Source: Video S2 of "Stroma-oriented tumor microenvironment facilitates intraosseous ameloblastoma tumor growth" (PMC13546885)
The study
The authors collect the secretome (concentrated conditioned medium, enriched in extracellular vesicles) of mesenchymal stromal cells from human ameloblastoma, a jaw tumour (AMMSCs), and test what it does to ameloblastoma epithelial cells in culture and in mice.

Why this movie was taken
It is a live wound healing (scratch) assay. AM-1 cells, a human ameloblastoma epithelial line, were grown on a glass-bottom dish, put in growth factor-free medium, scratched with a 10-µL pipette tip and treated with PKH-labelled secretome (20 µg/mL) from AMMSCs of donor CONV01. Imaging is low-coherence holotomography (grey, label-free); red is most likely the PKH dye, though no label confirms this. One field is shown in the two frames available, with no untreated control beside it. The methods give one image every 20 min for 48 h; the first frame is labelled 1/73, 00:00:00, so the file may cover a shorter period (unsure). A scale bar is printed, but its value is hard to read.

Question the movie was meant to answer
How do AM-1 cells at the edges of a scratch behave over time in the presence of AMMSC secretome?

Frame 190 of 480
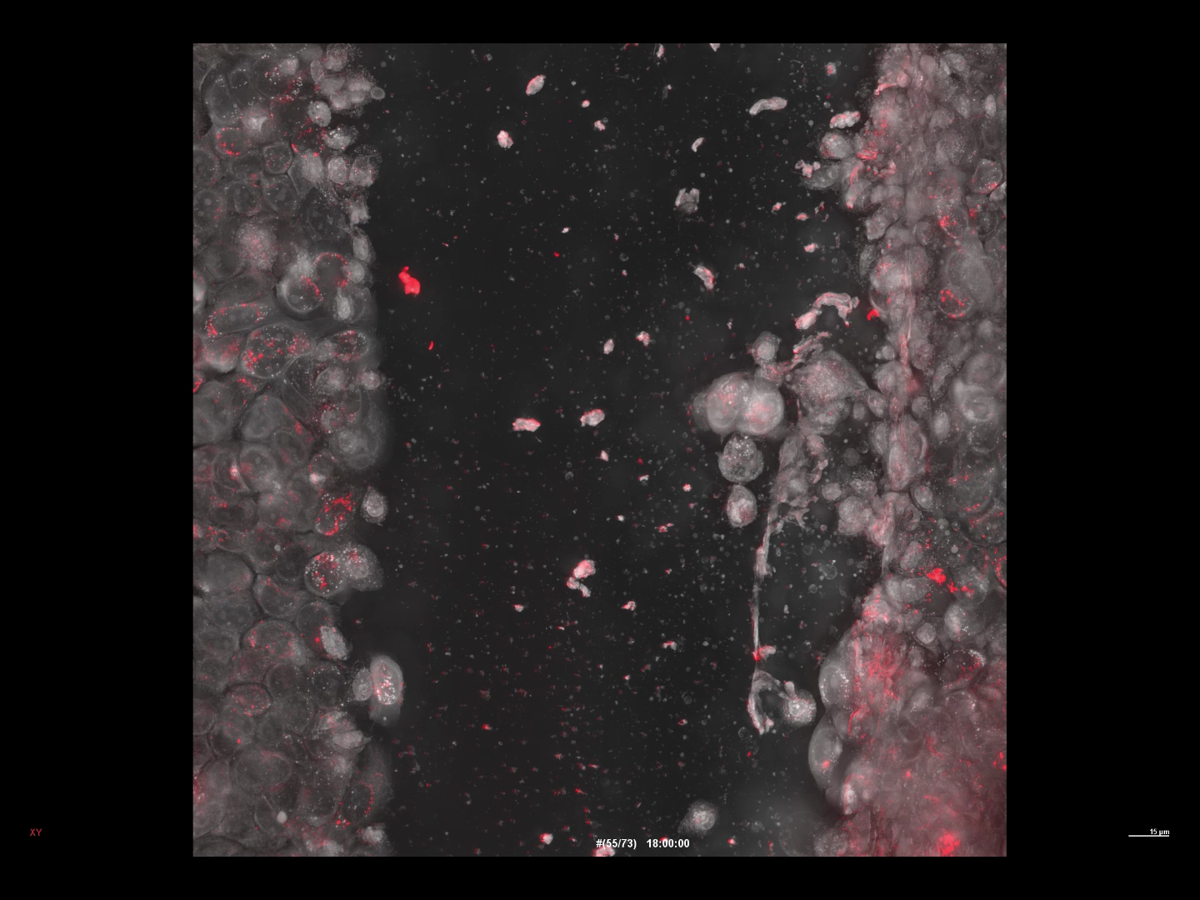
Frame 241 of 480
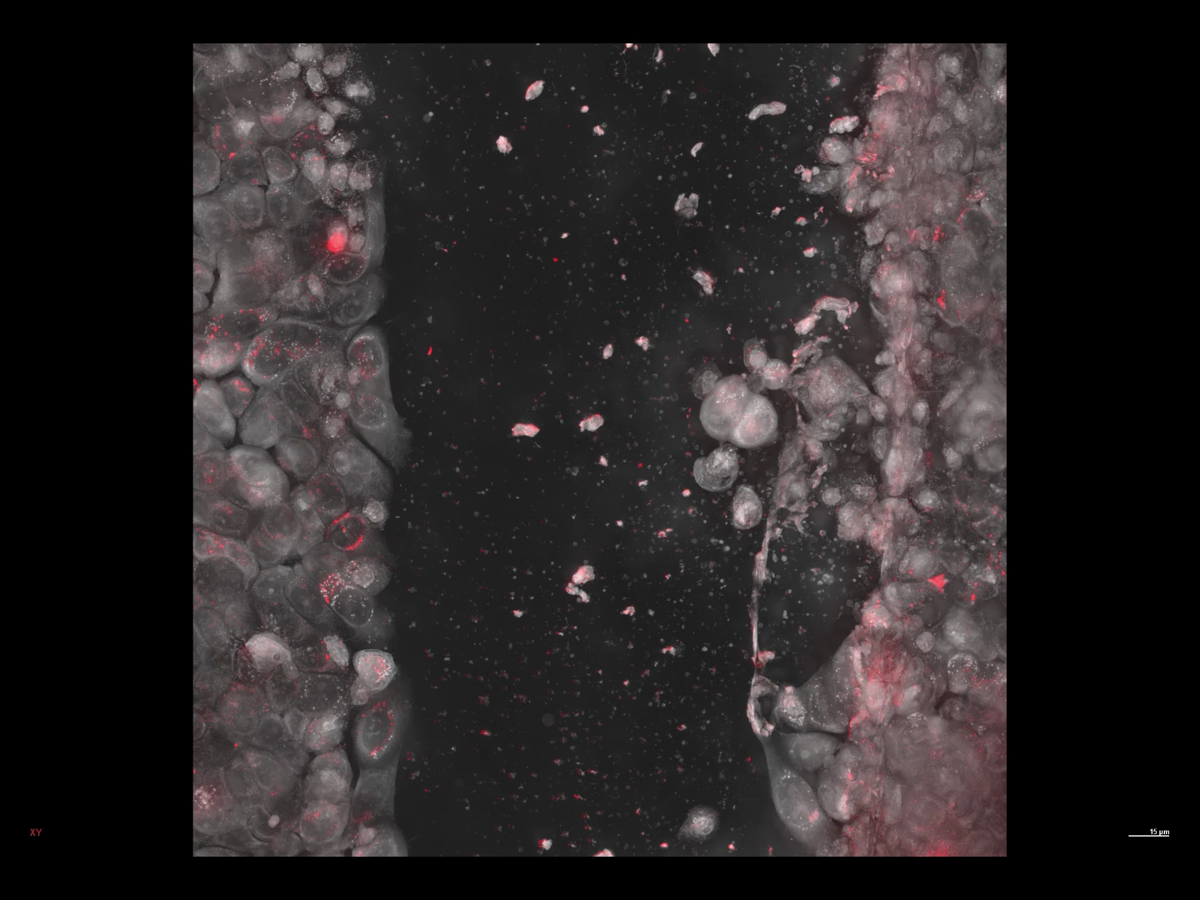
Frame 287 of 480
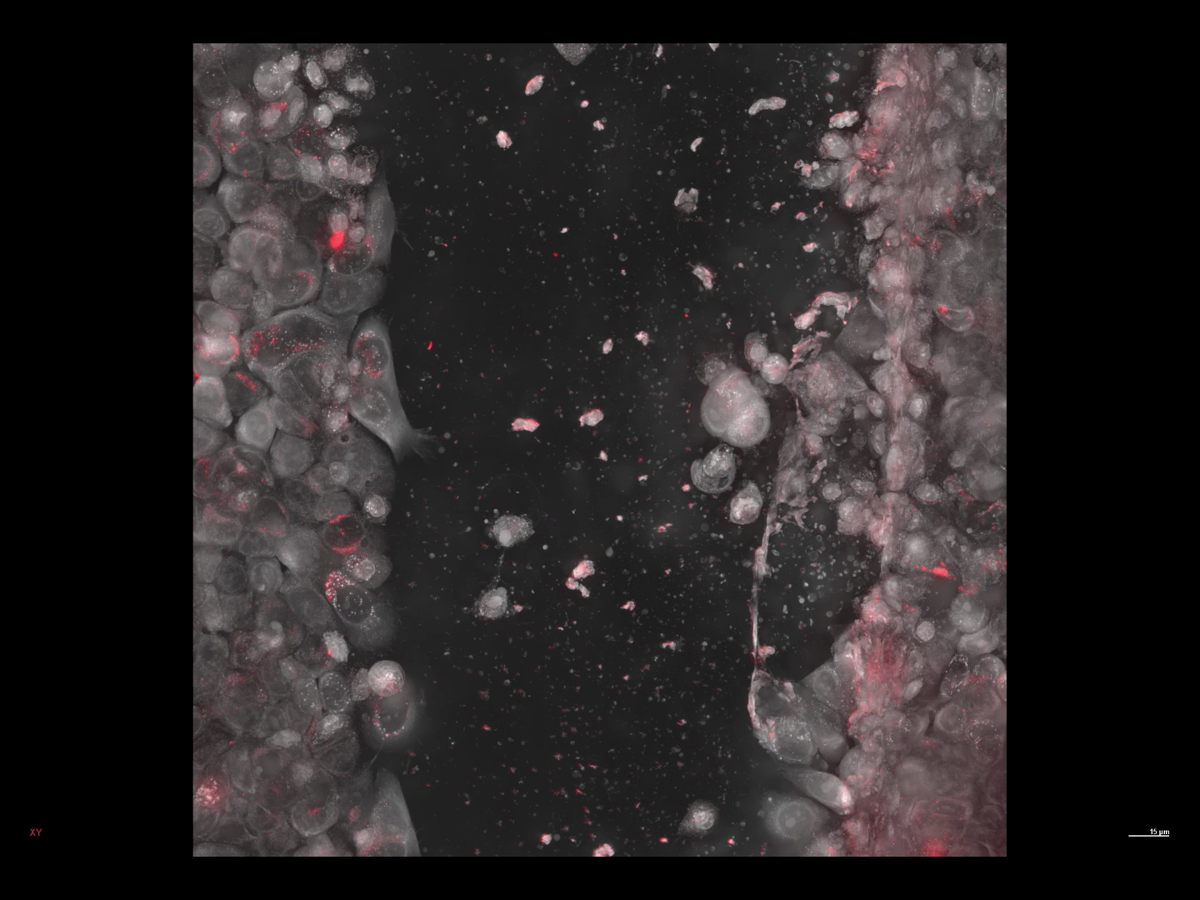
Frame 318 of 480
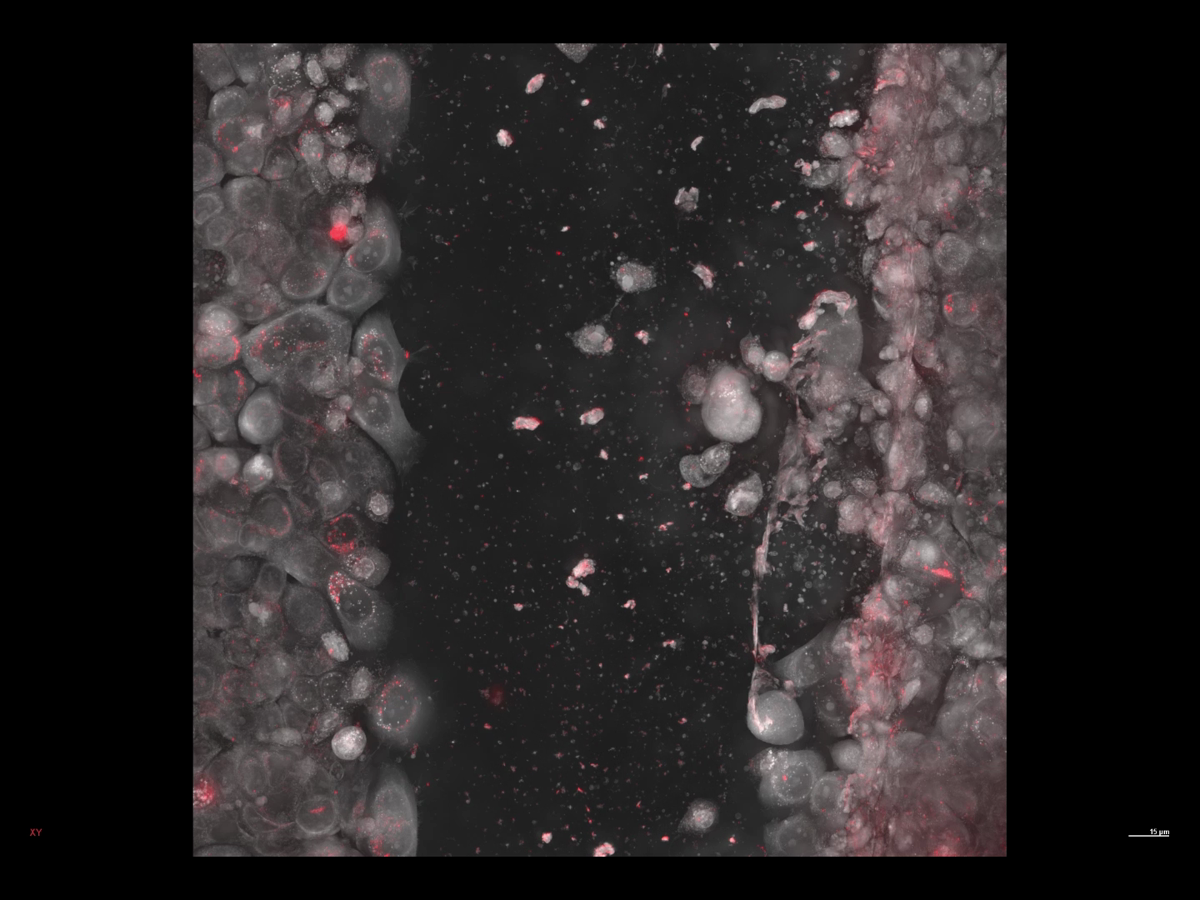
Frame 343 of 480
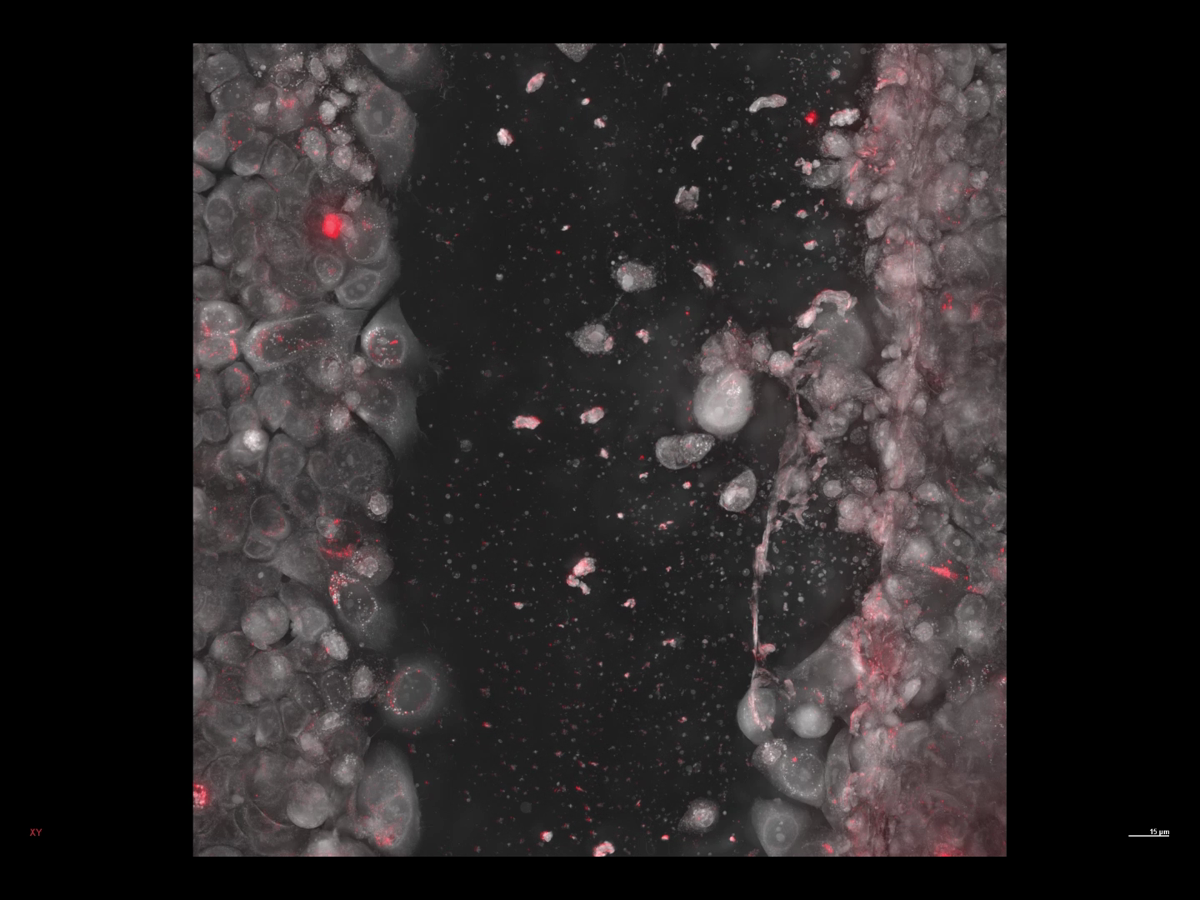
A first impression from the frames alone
Two large adjoining AM-1 spheres become one larger-looking sphere: possible cell-in-cell invasion, fusion or rotation. From about frames 137 to 246 two smooth spheres lie side by side with a sharp boundary between them. By frames 260-301 the boundary fades through a heart-shaped stage, and by about frames 328-343 one round body remains, with no second sphere leaving. The notes never explain how the pair became one. Poorly anchored epithelial tumour cells can invade each other (entosis) or fuse, and this clump is weakly attached. A doublet rotating until one cell lies above the other would look the same in a projection, and two bodies are distinct again at the end, so the event is unproven. If real, it would be a consequence of failed anchorage that the wound assay was not designed to show.

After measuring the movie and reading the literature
Merging cell pair is probably a rolling clump
In one dangling clump, two round tumour cells seem to become one, but the whole clump moves in the same image step, the same look appeared and reversed earlier, and two bodies are visible again later, so cells overlapping in a flattened view is the likeliest reason, although no depth images are available to prove it.

This concerns one pair of cells in one movie, and the test that would settle it, a depth stack, cannot be run on the file.

A clump of rounded AM-1 cells hangs from the torn right edge of the scratch. Two of its cells lie side by side for hours, then only one body seems to remain. Did one enter the other, did they fuse, or did the pair turn?

The appearance is real, but the description needs correcting. The file is 138 images stretched over 480 frames, with a splice at 241 and no clock afterwards. The pair does not blend slowly: its boundary is visible at frame 295 and altered in the next image. That step is the largest of 84 for change inside the pair and third for change in its surroundings, while a fixed debris patch ranks 28th. A clump that shifts as a whole would do this. The body is at first smaller, 399-449 square micrometres against 489, and more elongated, not larger and rounder.

The movie offers one comparison. Between frames 195 and 212 the same pair closed up, shrank from 494 to 421, and opened again to 470. So in both closing episodes the outline shrank while the surroundings moved (ranks 8 and 3 of 84). After the second, creases or second outlines remain at several frames, and two lobes are seen from about 424. One lobe ends at 19.7 micrometres, about one cell. Bright granules are in the upper half in 7 of 7 images at 326-347 and in the lower half in 17 of 17 at 421-477, so the body turned.

Several results do not fit neatly. Around frames 351-417 the body is nearly circular in places and shows inner arcs, which turning alone does not explain; two intact cells pressed together is the simplest addition. Loose cells were drifting in the gap near frame 298. The granules were not clearly confined to one cell beforehand, so I cannot prove which later lobe is which cell. Brightness rose only 5%.

Entosis under weak anchorage is known, and inner cells can escape. A brief, partial case here is not excluded, but I give it about 6%. What is seen is two bodies, one, then two. Overlap by tumbling is inferred, about 75%.

The passages of the paper I read use this video only for migration. Figures S1, S2 and S4 do not show the pair; main Figure 1 was not available. The other movie has no comparable clump. Low interest.

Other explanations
(a) Two intact cells pressed tightly into a near-spherical doublet and later loosening: about 15% as the main cause; also a likely addition to tumbling. For: inscribed diameter 22.5-24.2 um at 375-417 (421: 22.2) is near the 24.2 um expected for a sphere of two 19.2 um cells (inference). Against: does not explain the sudden motion of the surroundings; outline includes satellites in some frames.
(b) Entosis, whole or partial, then release: about 6%. For: weak anchorage; arcs at 389-414, and a granule-filled lobe set into the larger body at 414-417; inner cells exited in 4 of 13 cases in PMC5624876. Against: onset in one step with clump motion; no entotic vacuole or crescent nucleus recognised by me; two lobes return.
(c) Fusion: about 2%. Against: two lobes return, one of single-cell size; outline at 305-330 (equivalent diameter 22.5-23.1 um) is under a two-cell sphere. The granule evidence does not exclude it.
(d) Loss of one cell: about 2%. Against: none seen leaving; two lobes return.
(e) Splice: does not cause it. Splice at 241, pair still visible at 295.

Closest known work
Nearest opened: PMC5624876 (passages). Entosis in attached A431 and MCF7 cells, five stages of about 1, 7, 3, 3 and >24 h; 9 of 13 inner cells degraded, 4 exited. Same: epithelial tumour cells followed in time. Differs: internalisation was verified by electron and confocal microscopy; here it is not shown.
PMC5505699 (opened, a check, passages): entosis is typically triggered by loss of matrix adhesion; mitosis can drive it in attached cells. Same: weak anchorage. Differs: inner cells verified.
PMC9943890 (title and opening only): rotation of T84 colonies on a substrate. PMC7370299 (title and opening only): ovarian cancer aggregates compact over 24 h.
One search for ameloblastoma with entosis or cannibalism returned no ameloblastoma paper. Left as new: nothing established; only an unproven 1-of-1 resemblance in AM-1 cells.

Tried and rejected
Ring change of a check replaced by one outside both outlines: the step at 298 drops from the largest to 3rd of 84. Summed grey value (4.00 at 295, 3.61 at 330, 3.82 at 393, x1e5) not used as mass: projection type and display scaling unknown; the fall at 330 is not read as cell loss. Watershed recovers the visible pair in 11 of 12 images at 212-249 but misses the visible boundary at 253-295, so its count of one later is not evidence of merging. First granule angle was dominated by boundary texture. Granules cannot show absence of fusion (see best explanation). First segmentation joined satellites and was tightened.

